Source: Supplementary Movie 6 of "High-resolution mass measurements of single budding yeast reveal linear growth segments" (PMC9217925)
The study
The authors attach one living haploid Saccharomyces cerevisiae cell to the free end of a tiny concanavalin A-coated cantilever in culture medium at 30 °C. A blue laser (405 nm) at the cantilever base makes it oscillate, an infrared laser reads the movement, and the shift in resonance frequency gives the total mass of the attached cell. A microscope images it at the same time.

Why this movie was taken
It is a test of increased blue laser power over a long measurement. The methods give 28 µW for high-amplitude experiments, probably including this one, against the usual 8 µW. Left: differential interference contrast image, no fluorescence; the dark bar is the cantilever. Right: total mass (pg) against time (min), drawn as the movie runs; by the paper's convention black is raw data and red a moving average. The printed clock runs from 0 to 160 min, about 5 min per frame. Scale bar 10 µm.

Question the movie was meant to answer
What happens to the cell's morphology and mass over time when the blue laser power is increased?

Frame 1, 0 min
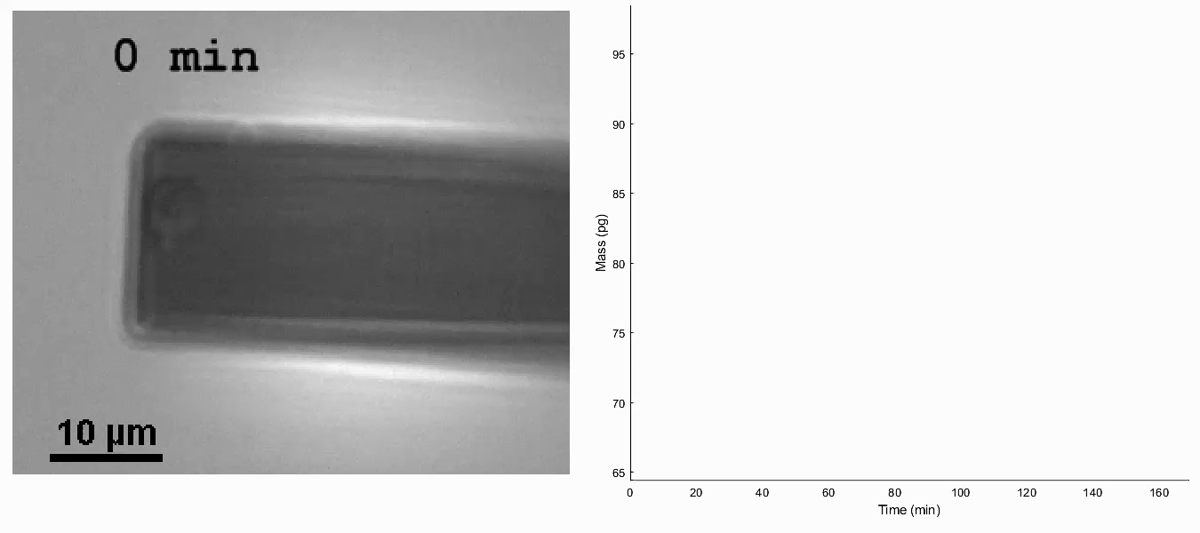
A single haploid budding yeast cell sits near the free end of the cantilever, held by concanavalin A, a lectin that binds mannose-rich glycoproteins in its wall. The cell is a roughly round body about 4–5 µm across, and a rounded internal structure is probably its vacuole. A small protrusion on one side may be a young bud, which would place the cell just past commitment to division, but contrast over the dark cantilever is too poor to be sure.

In rich conditions such a cell takes up nutrients, makes protein and wall, and directs secretion along polarised actin into the bud, while turgor expands the new, pliable wall. Water makes up most of the total mass being weighed, so the reading follows both biosynthesis and water balance, and includes any attached bud.

The experiment asks whether that growth survives stronger 405 nm light. In other work, violet-blue light excites flavins and porphyrins, generating reactive oxygen species that damage respiratory components and trigger stress responses; yeast has no dedicated photoreceptor, so harm is mainly photochemical. Here the light strikes the cantilever base, so the cell probably receives only stray light, along with stronger oscillation and perhaps slight heating.

No mass has been plotted yet; the cell looks intact, and this is its baseline.

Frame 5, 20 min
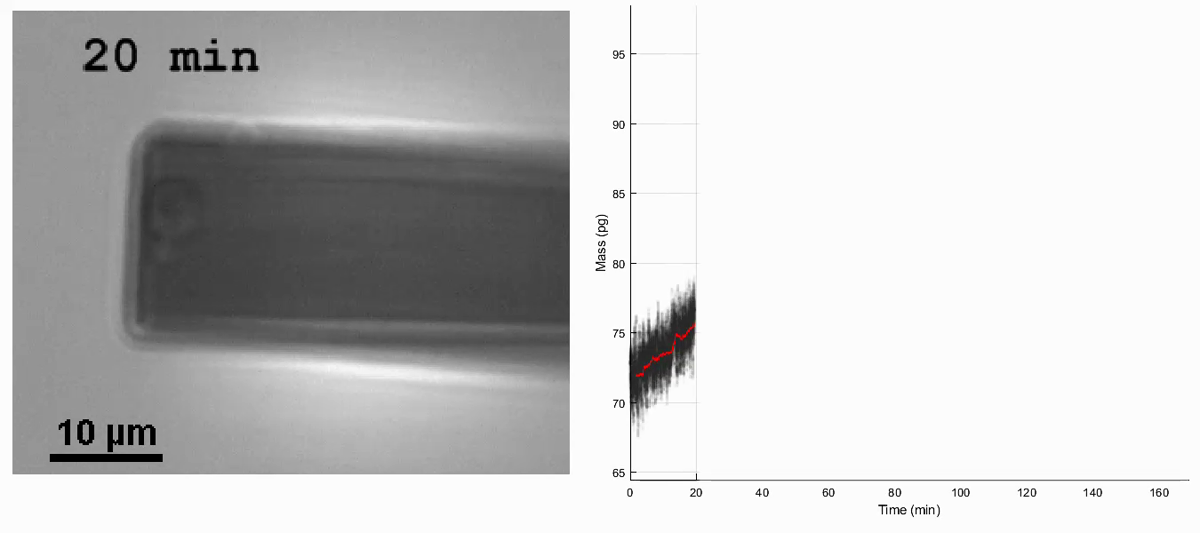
The cell is still growing, so the stronger drive has not stopped biosynthesis in this first stretch. The averaged total mass rises from about 72 to 75.5 pg, roughly 5% in 20 minutes. This probably reflects nutrient uptake and synthesis of protein and wall, with water following the added solutes. At this pace doubling would take about four hours, slow for yeast in rich medium, but growth rate varies through the cell cycle and there is no low-power control here to show that light is responsible.

The small protrusion is already enlarging: it extends from roughly 1.5 to 2 µm and its bright centre moves about half a micrometre away from the body, which stays near 5 µm across. That is how a young bud behaves, with polarised secretion delivering wall and membrane to it while the mother barely widens. A sphere growing from 1.5 to 2 µm adds about 3 pg, so the bud could hold most of the gain, though its faint edges make this a rough estimate.

The gain is uneven, with about 1 pg added abruptly near 13 minutes. Synthesis is unlikely to be that sudden; quick water entry, a slight shift of the cell on the cantilever or attached material could explain it.

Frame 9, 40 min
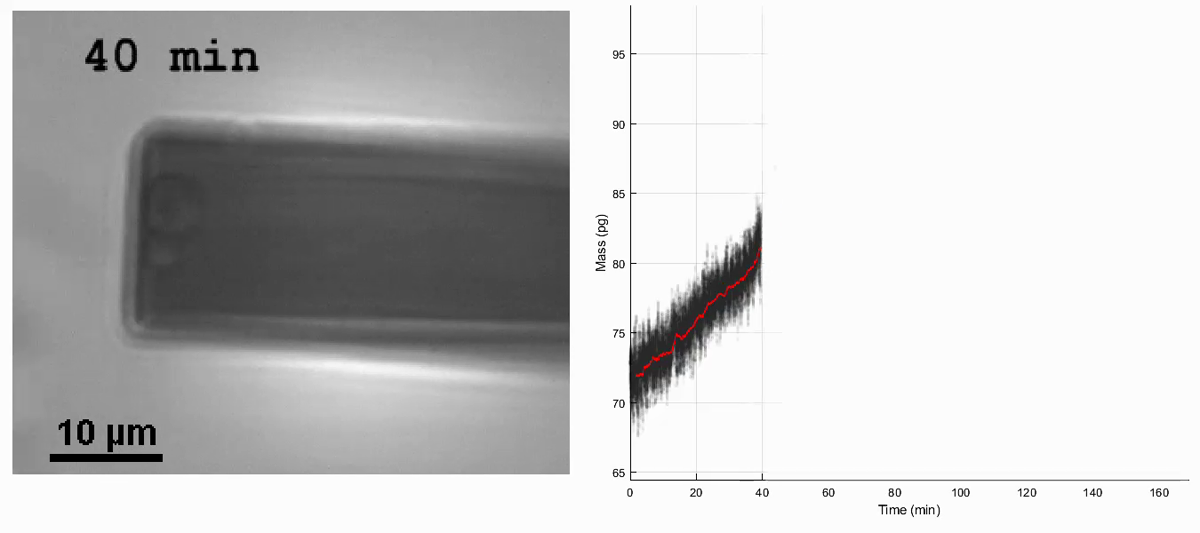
The cell keeps growing, so the stronger laser drive has produced no visible growth arrest by 40 minutes. Averaged mass climbs from about 75.5 to 81 pg, roughly 7% against 5% in the first 20 minutes. The underlying pace holds at about 0.2 pg/min until roughly 36 minutes, so most of the difference comes from the last few minutes.

The bud goes on extending, from about 2 to 2.7 µm, and looks rounder and more distinct beside a mother of nearly constant size. Polarised secretion is therefore probably sending much of the new wall and membrane there: a sphere widening this much would add about 6 pg, the same order as the whole gain. The mother also moves gradually about 0.3 µm away from the bud along the line joining them, perhaps pushed off by the expanding bud or pivoting on its lectin contacts.

The gain is steepest at the end, with about 2 pg added after 35 minutes. That could be faster growth, but water entry, the cell's shift on the cantilever or the unsettled end of the moving average could also contribute.

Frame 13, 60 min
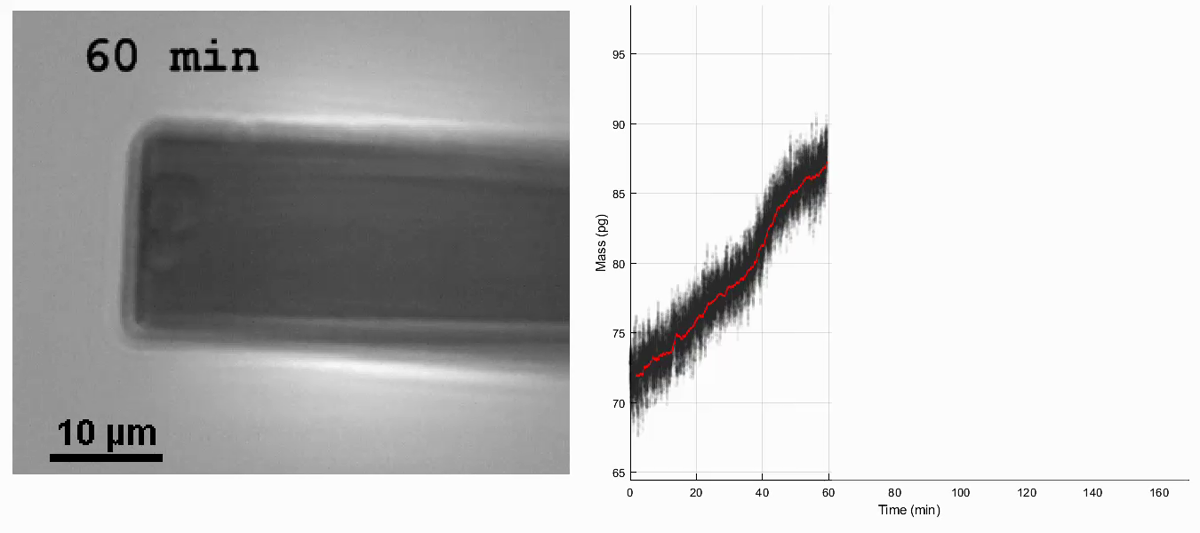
The cell goes on growing under the stronger drive, but in distinct phases. Averaged mass rises from about 81 to 87 pg, again roughly 7%. The steep phase that began near 37 minutes lasts until about 45 minutes at close to 0.5 pg/min, then growth settles to about 0.2 pg/min, near its earlier pace. Because the gain persists, the late rise at 40 minutes was not an artefact of the averaging.

The bud extends further, to about 3 µm, beside a mother of little-changed size, so steady outward growth now spans the whole hour. Widening from about 2.7 µm would add roughly 4–6 pg, so the bud could hold most of the new mass.

The burst may reflect faster secretion and wall expansion with water following, perhaps tied to a cell-cycle step, but no marker tests this, and a small shift of the cell could also contribute. The slowdown is only a return to the earlier rate, so it is not evidence of light damage.

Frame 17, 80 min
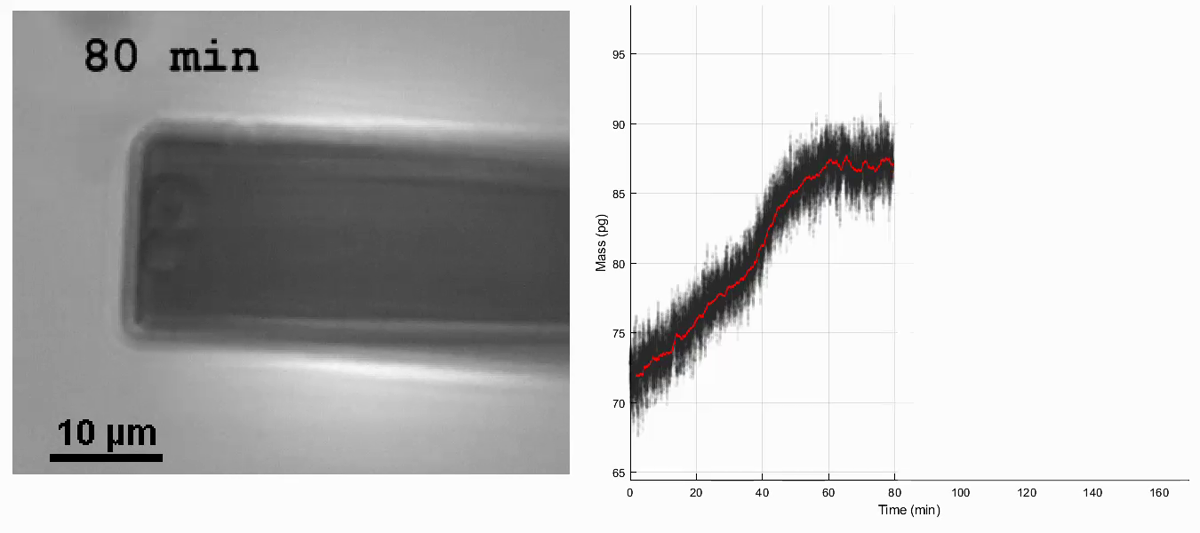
The cell has stopped gaining net mass. The averaged reading levels off at about 61 minutes and stays near 87 pg to 80 minutes, wandering by only about 0.5 pg, whereas the earlier 0.2 pg/min would have added about 4 pg. The slowdown I discounted at 60 minutes may therefore have been the approach to this stop.

The mother and the probable bud keep their outlines, with no clear further enlargement. With mass also held, there is no sign of collapse, major water loss or detachment, so the cell is not visibly failing; metabolism could continue without net accumulation.

One explanation is accumulated photochemical or mechanical stress, which could restrain nutrient signalling, translation and secretion. Another is the cell cycle: in other work, yeast growth slows around late mitosis and cytokinesis as secretion is redirected from the bud to the neck. Neither nuclear division nor septation can be seen here. Resumed growth would favour a cycle pause; a lasting plateau would make stress more likely.

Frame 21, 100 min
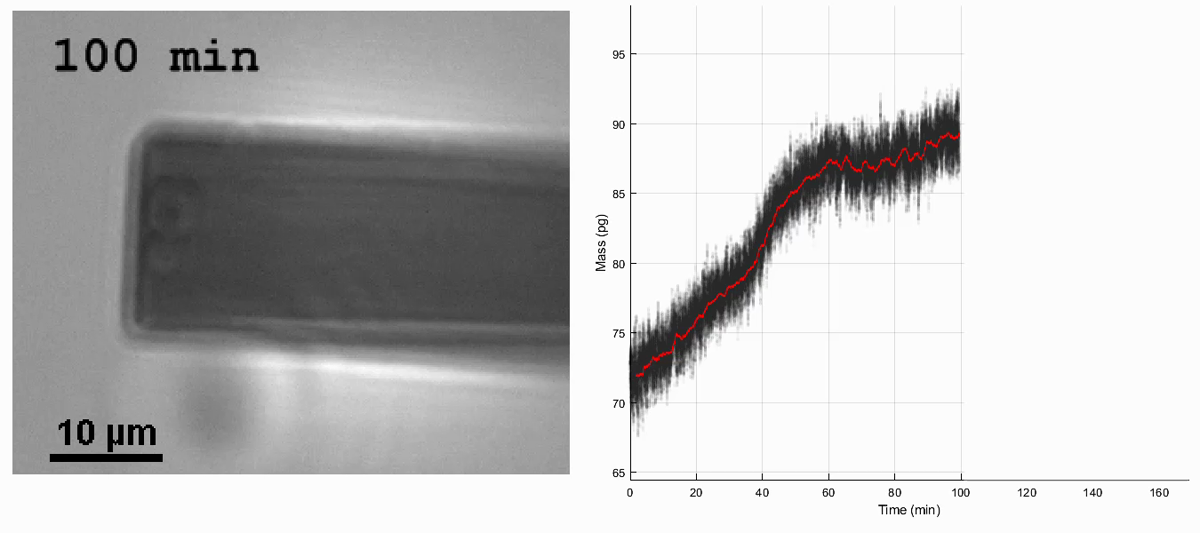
The cell is gaining net mass again, but slowly. The averaged reading goes from about 87 to 89 pg, roughly 2.5% in 20 minutes, or about 0.1 pg/min, half the pace before the plateau. Fluctuations of around 0.5 pg hide any trend at first; most of the lasting gain comes after about 88 minutes, and the last few minutes are nearly level.

The plateau was therefore not a permanent stop, which favours a temporary pause, perhaps around late mitosis and cytokinesis, with synthesis and wall expansion now restarting. Mild stress with partial adaptation would also fit, since growth remains slow.

The mother and probable bud stay side by side with no clear enlargement; spread over both, 2 pg would be invisible here. Separation cannot be judged, because lectin could hold divided cells together. Blurred bodies drift past, but none visibly attaches, so added material is an unlikely though not excluded source of the gain.

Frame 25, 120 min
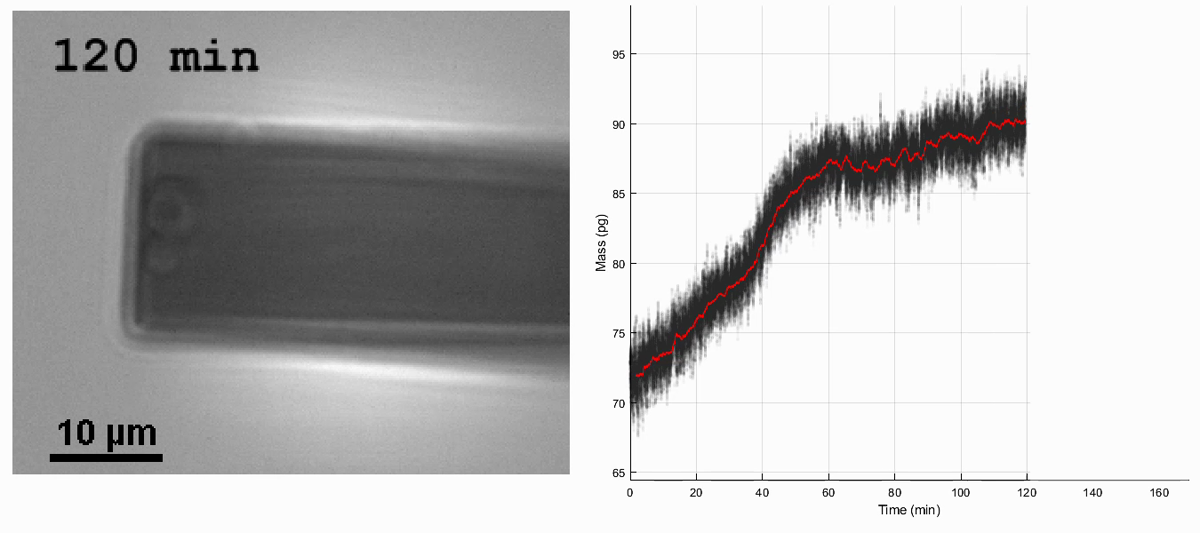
The cell is barely growing now. Its averaged mass goes from about 89 to 90 pg, roughly 1% in 20 minutes and about half the previous interval's already slow pace. Nearly all of that comes between about 105 and 109 minutes, with level stretches on either side. A step this small could be a brief bout of growth, water uptake, a slight shift of the cell or instrument drift.

The cell has gained only about 3 pg since 60 minutes, against 15 pg in the first hour. A cytokinesis pause usually lasts a small part of the yeast cycle, so I gave recovery too much weight at 100 minutes; an hour of slow growth makes sustained restraint more likely. Oxidative or mechanical stress could be limiting translation and secretion, but a cell-cycle delay would also fit, and no low-power control is shown.

The mother and probable bud keep their outlines, with no new bud discernible. The retained mass argues against lysis or major water loss.

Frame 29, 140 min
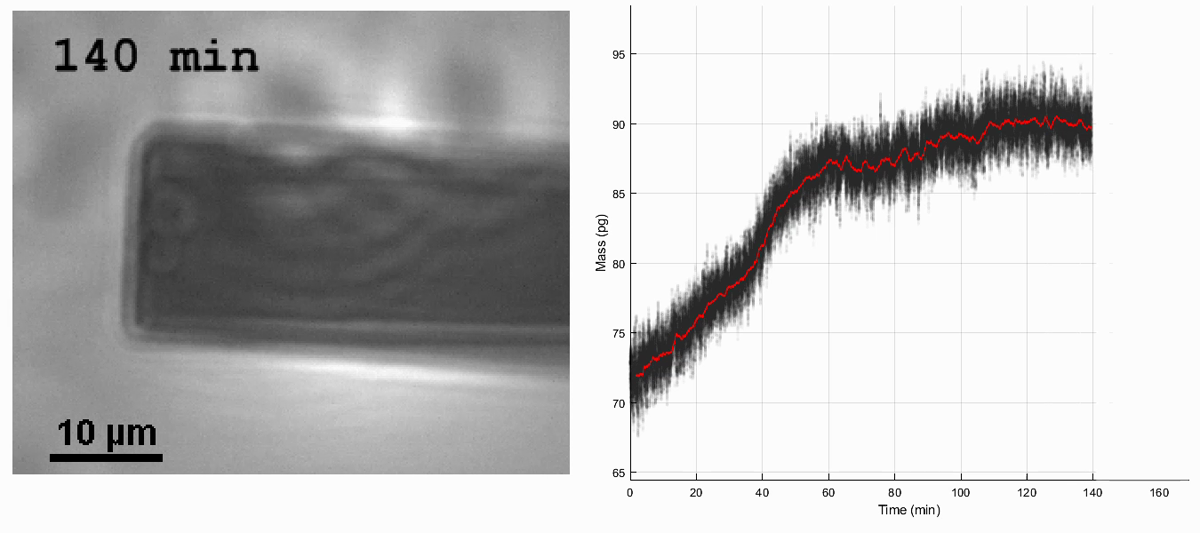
The cell has stopped accumulating net mass a second time. Its averaged reading has stayed near 90 pg since about 109 minutes and ends slightly lower, at about 89.7 pg, a dip no larger than its usual wandering. Synthesis and water uptake are therefore no longer outpacing losses, although turnover and energy metabolism may continue unseen.

This half-hour stop, after an hour of faltering growth, strengthens the case for lasting restraint over a cytokinesis pause. Oxidative damage, sustained mechanical stress or mild heating could be lowering nutrient signalling and translation, or holding the cell cycle at a checkpoint; the movie cannot separate these, and it lacks a low-power control.

The mother and probable bud keep their size and no new bud is discernible, though blurred bodies, probably drifting yeast, degrade the view by 140 minutes. Without a mass step, none appears to have attached. The retained mass argues for arrest without gross lysis, but does not prove viability.

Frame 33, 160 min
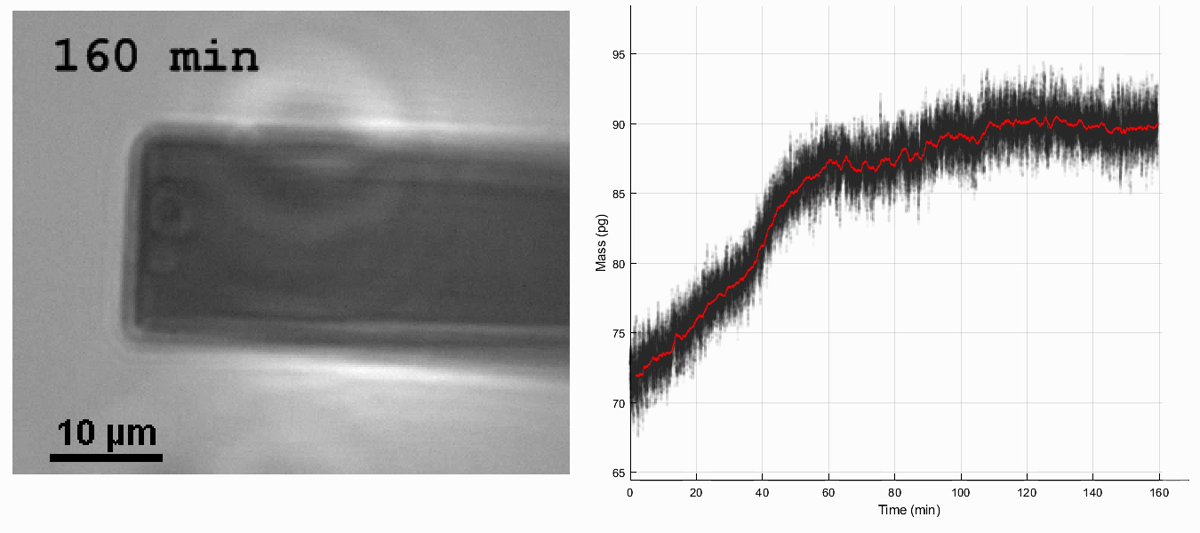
The cell remains arrested in net growth, and the stop now spans about 50 minutes. Its averaged mass dips to about 89.5 pg near 145–150 minutes and ends close to 90 pg. This small return is within the usual wandering, so it shows neither progressive loss nor recovery.

The mother and probable bud are still attached, with similar outlines and no discernible new bud. Under the stronger drive, the cell has therefore gained about 15 pg in the first hour, 3 pg by about 109 minutes, and essentially nothing since, without visible collapse.

This delayed, lasting stop fits accumulating oxidative or mechanical stress that probably restrains translation, secretion and budding, perhaps through a checkpoint. Local nutrient limitation or a cell-intrinsic arrest cannot be excluded without a low-power control. Losing turgor and cytoplasmic solutes would probably cost several picograms, so gross leakage is unlikely, but only a viability dye or regrowth at low power could show whether the arrest is reversible.

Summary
A budding yeast cell gains mass when nutrient uptake, synthesis and osmotic water entry outpace losses. During budding, polarised secretion sends much of the new material into the bud, as known from other work. This lectin-held cell began near 72 pg, about the mass of a 5 µm sphere, with a small protrusion. It reached about 81 pg by 40 minutes and 87 pg by 60 minutes, growing fastest at about 37–45 minutes. The protrusion extended steadily meanwhile, from about 1.5 to 3 µm, so it is almost certainly a bud, while the mother stayed near 5 µm.

Net growth then paused from about 61 to 80 minutes, the bud stopped extending at about the same time, and the cell added only about 3 pg by 109 minutes. It stayed near 90 pg until 160 minutes. The bud remained attached, and no new bud was discernible. The delayed stop probably reflects accumulated photochemical or mechanical stress restraining translation and secretion. In other work, visible light acts on yeast through flavins, porphyrins and peroxide (PMC7667738, PMC5376668), but no such pathway was observed here. Retained mass argues against gross leakage.

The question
The movie answers partly. Under the presumed higher power, the cell grew by roughly a quarter in total, but its net growth slowed after about 60 minutes and stopped after about 109. The plots at 40, 80, 120 and 160 minutes show this clearly. Morphology changed in step: the bud enlarged between 0 and about 60 minutes, then mother and bud kept similar outlines to 160 minutes, without visible collapse or rebudding. Poor contrast over the cantilever could hide modest changes.

This movie has no low-power control, but the same study's three usual-power recordings (Supplementary Movies 1–3) give a comparison. Their mass rose about 56, 74 and 31% in the first hour, against 21% here; their flat stretches lasted about 20 minutes at most and growth resumed each time. Lasting arrest is therefore not the usual result of weighing a cell this way. The cells began in different states and only one was filmed here, so the contrast supports a power effect without separating light, heat and oscillation.

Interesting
First, the bud may hold most of the new mass. Growing from about 1.5 to 3 µm would add roughly 14 pg, close to the 15 pg gained in the first hour, and bud extension and mass gain stopped together. I am moderately confident; a fluorescent wall or membrane marker with volume imaging could test it.

Second, growth accelerated shortly before slowing. This could mark a cell-cycle transition rather than the start of damage. The mother also shifted about 0.3 µm away from the bud between 20 and 40 minutes, so a small change of position could contribute. Confidence is low; nuclear and septin reporters at both powers, with an oxidative-stress reporter, could align growth with mitosis, cytokinesis and stress.

Third, the rounded structure in the mother, probably the vacuole, comes and goes: it is distinct at 0 minutes, faint at about 45–60, clearest at about 100–130 and fainter again by 160. Real vacuolar fusion or a fall in TORC1 nutrient signalling could contribute, but a lasting stress response should not fade, so focus or rotation of the cell is more likely. Confidence is very low; a vacuolar membrane marker and a TORC1 activity reporter, imaged at both powers, would test it.

